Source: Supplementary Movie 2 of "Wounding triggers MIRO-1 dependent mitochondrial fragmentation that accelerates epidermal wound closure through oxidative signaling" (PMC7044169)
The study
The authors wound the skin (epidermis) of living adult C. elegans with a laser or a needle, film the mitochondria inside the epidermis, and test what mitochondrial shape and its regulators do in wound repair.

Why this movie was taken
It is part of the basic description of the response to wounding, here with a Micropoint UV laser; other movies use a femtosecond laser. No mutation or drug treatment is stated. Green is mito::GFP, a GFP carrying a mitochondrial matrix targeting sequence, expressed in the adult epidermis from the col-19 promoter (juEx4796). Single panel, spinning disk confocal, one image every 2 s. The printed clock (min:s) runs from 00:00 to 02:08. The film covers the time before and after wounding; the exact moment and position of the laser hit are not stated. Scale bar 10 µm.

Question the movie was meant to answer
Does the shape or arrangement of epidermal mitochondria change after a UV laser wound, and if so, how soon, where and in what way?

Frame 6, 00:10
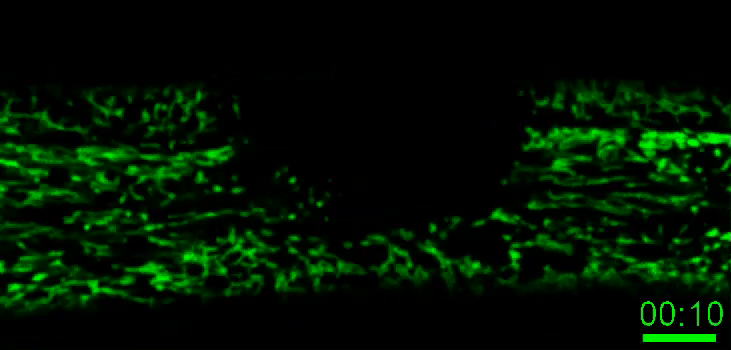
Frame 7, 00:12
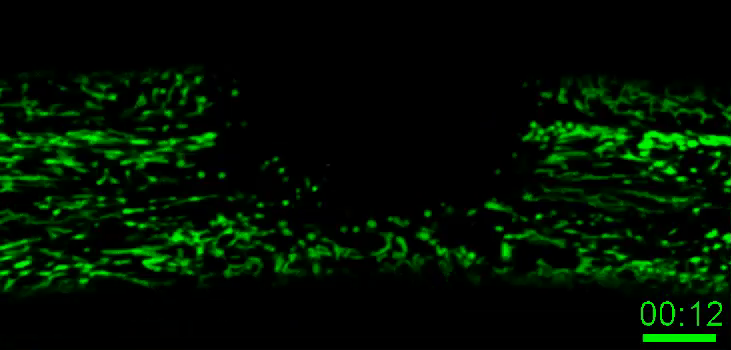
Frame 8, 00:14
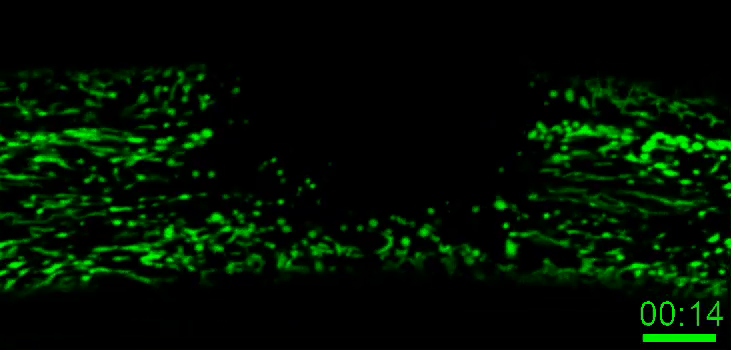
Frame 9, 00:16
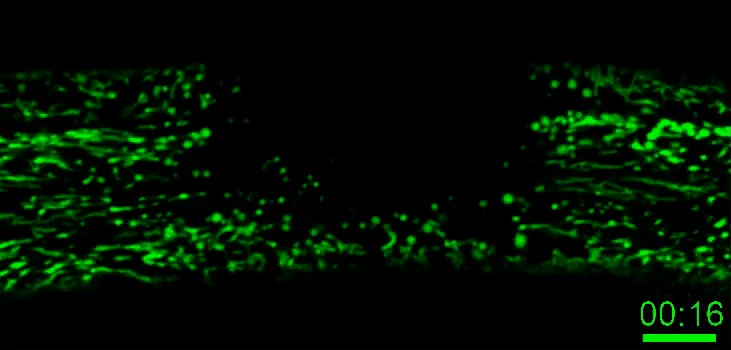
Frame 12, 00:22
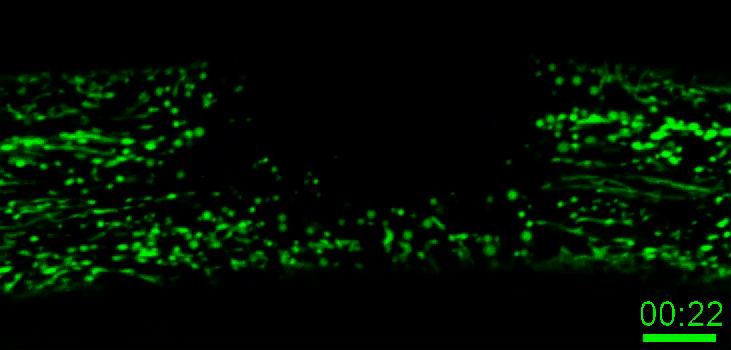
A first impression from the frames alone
A midline band of mitochondria stays tubular among fragmented neighbours. Seen: on both sides of the dark area, thin axial tubules at the same lateral position stay long to the end, while mitochondria a few micrometres above and below become spheres within seconds to tens of seconds. Because the spared class recurs on both sides, chance variation between single mitochondria is less likely than a compartment or depth difference. Known: the seam is a separate lateral syncytium beside hyp7, and col-19 can be active there. Inference: the breakup signal may run through hyp7 cytoplasm and stop, or weaken, at the seam boundary. If so, the spared band is a built-in control arguing against light dose or body-wide stress as the trigger. Thinner calibre or greater depth could also explain it.

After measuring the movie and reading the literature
A midline strip of mitochondria resists wound breakup
After a laser wound in worm skin, most nearby mitochondria swell into balls, but a narrow midline strip, possibly the separate seam tissue, stays thread-like for two minutes; in other films the midline breaks up first or no differently, so it is not simply protected.

What cannot be tested comes first. No film here marks the seam border, images calcium in both compartments, gives depth, or says where the laser struck. So what is seen is a pattern of shape; tissue identity and cause are inferred.

The pattern in this movie is real, in one animal. After the hit, mitochondria around the cleared patch turn from threads into balls, but a thin midline strip on both sides keeps threads to the last frame. A scan across the body finds the least swelling at 0.60 of body width on both sides: 0.6-0.75 µm there, 0.8-1.5 µm elsewhere. Elongation at frame 50 is 4.2-5.0 against 2.0-2.5. The left side is the weaker one: the threads shorten from the wound side, and at frame 18 the strip is no more elongated than the flank above.

Does the seam stop the signal? Over seven wounded animals scored, the midline was later than its neighbours in two (this one; Movie 6 wild type), earlier in three (Movie 5 wild type; two miro-1 mutants in Movie 12), and not clearly different in two (Movies 1 and 9). In Movie 6 the midline holds its threads at 90 s (4.5 against 2.5 and 2.1) but nearly converges by 190 s. In Movie 5 midline elongation falls from 4.7 to 2.6 within two frames of the hit while hyp7 above stays at 4.7. Movie 12 shows the same order, though those mutations slow the spread in hyp7, so the lead there may not be normal behaviour.

General protection of the seam therefore fails. What survives is narrower: the midline can act on its own schedule, in either direction, as a separate cell would. Separate colour in the Movie 6 midline supports a separate pool, and AJM-1 places the seam at the midline. Depth remains a serious rival: the body shifts at the hit, threads cannot be matched across it, and the strip is dim. Chance differences in local dose are also open. Thin calibre is unlikely.

The paper states that seam and hyp7 both fragment after needle wounding. Its figures for these films, Fig. 1c, 3c, 4 and Supplementary Figs. 1 and 3, measure distance, not compartments. Injury signals limited to certain neighbouring cells are known in retinal pigment epithelium. What is left is a modest lead, a possible timing difference between seam and hyp7, to be tested with a seam marker, calcium imaging and aimed wounds.

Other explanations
1) Seam generally shielded from the hyp7 signal (first reader's form). For: Movies 2 and 6. Against: Movies 5 and 12 and the paper's own statement that seam fragments after needle. 0.1. 2) Depth or focus: a deeper layer comes into focus as the body shifts at the hit. For: band dimmer, poor matching across the hit, shift about 25 px. Against: axial tubules lie at a similar position before the hit; cannot be excluded without z. 0.2. 3) Thin calibre resists rounding. Against: pre-wound widths nearly equal (left 0.55 against 0.60-0.62, right 0.59 against 0.64-0.65 µm), near resolution so weakly tested; thin midline networks bead early in Movie 5. 0.08. 4) Chance variation in local dose or distance from the wound, with no compartment involved. For: left threads shorten from the wound side; no consistent direction across 7 animals. Against: same position on both sides. 0.1. 5) Excretory canal or another axial cell; no evidence here that col-19 labels it. 0.02. 6) Motion blur or segmentation: neighbours in the same frames are round for more than 50 frames. Below 0.02.

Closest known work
Nearest: PMC7044169 (source, opened). Same films; reports seam and hyp7 both fragment after needle at 5 min. Left as new: in laser films the two can differ in timing, in either direction. PMC5680572 (opened, passages): light-evoked Ca2+ and mitochondrial potential changes reach only some neighbouring retinal pigment cells and need gap junctions; same principle of cell-limited injury signal, different tissue, no shape readout. PMC7043892 (opened, passages): laser wounds beside the seam, GCaMP rise, seam microtubule dynamics differ from hyp7 under tba-2/tbb-2 RNAi; no mitochondria in those passages. PMC7855202 (opened, passages): review, restates the fragmentation result, no seam difference in those passages. PMC7225088: seen in search only, not opened; fly embryo Drp1 and wound healing.

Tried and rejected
Elongation by tenths of body width was unstable before wounding because networks merge. Round-area fraction is unreliable: Movie 5 frame 1 gave 0.76 for an unwounded flank. Movie 1 as a repeat rejected: the lower flank is at least as tubular as the midline (5.2-7.1 against 2.8-3.7). Movie 9: both bead near the wound, by eye only. Matching single tubules across the hit failed. Movie 12 Rho flanks are already low in elongation before wounding (1.8-2.4), so there elongation tests the band's drop better than the flanks' lack of one; widths agree (band 3.7 -> 5.0 px, flanks 2.8-2.9 -> 2.9-3.1).

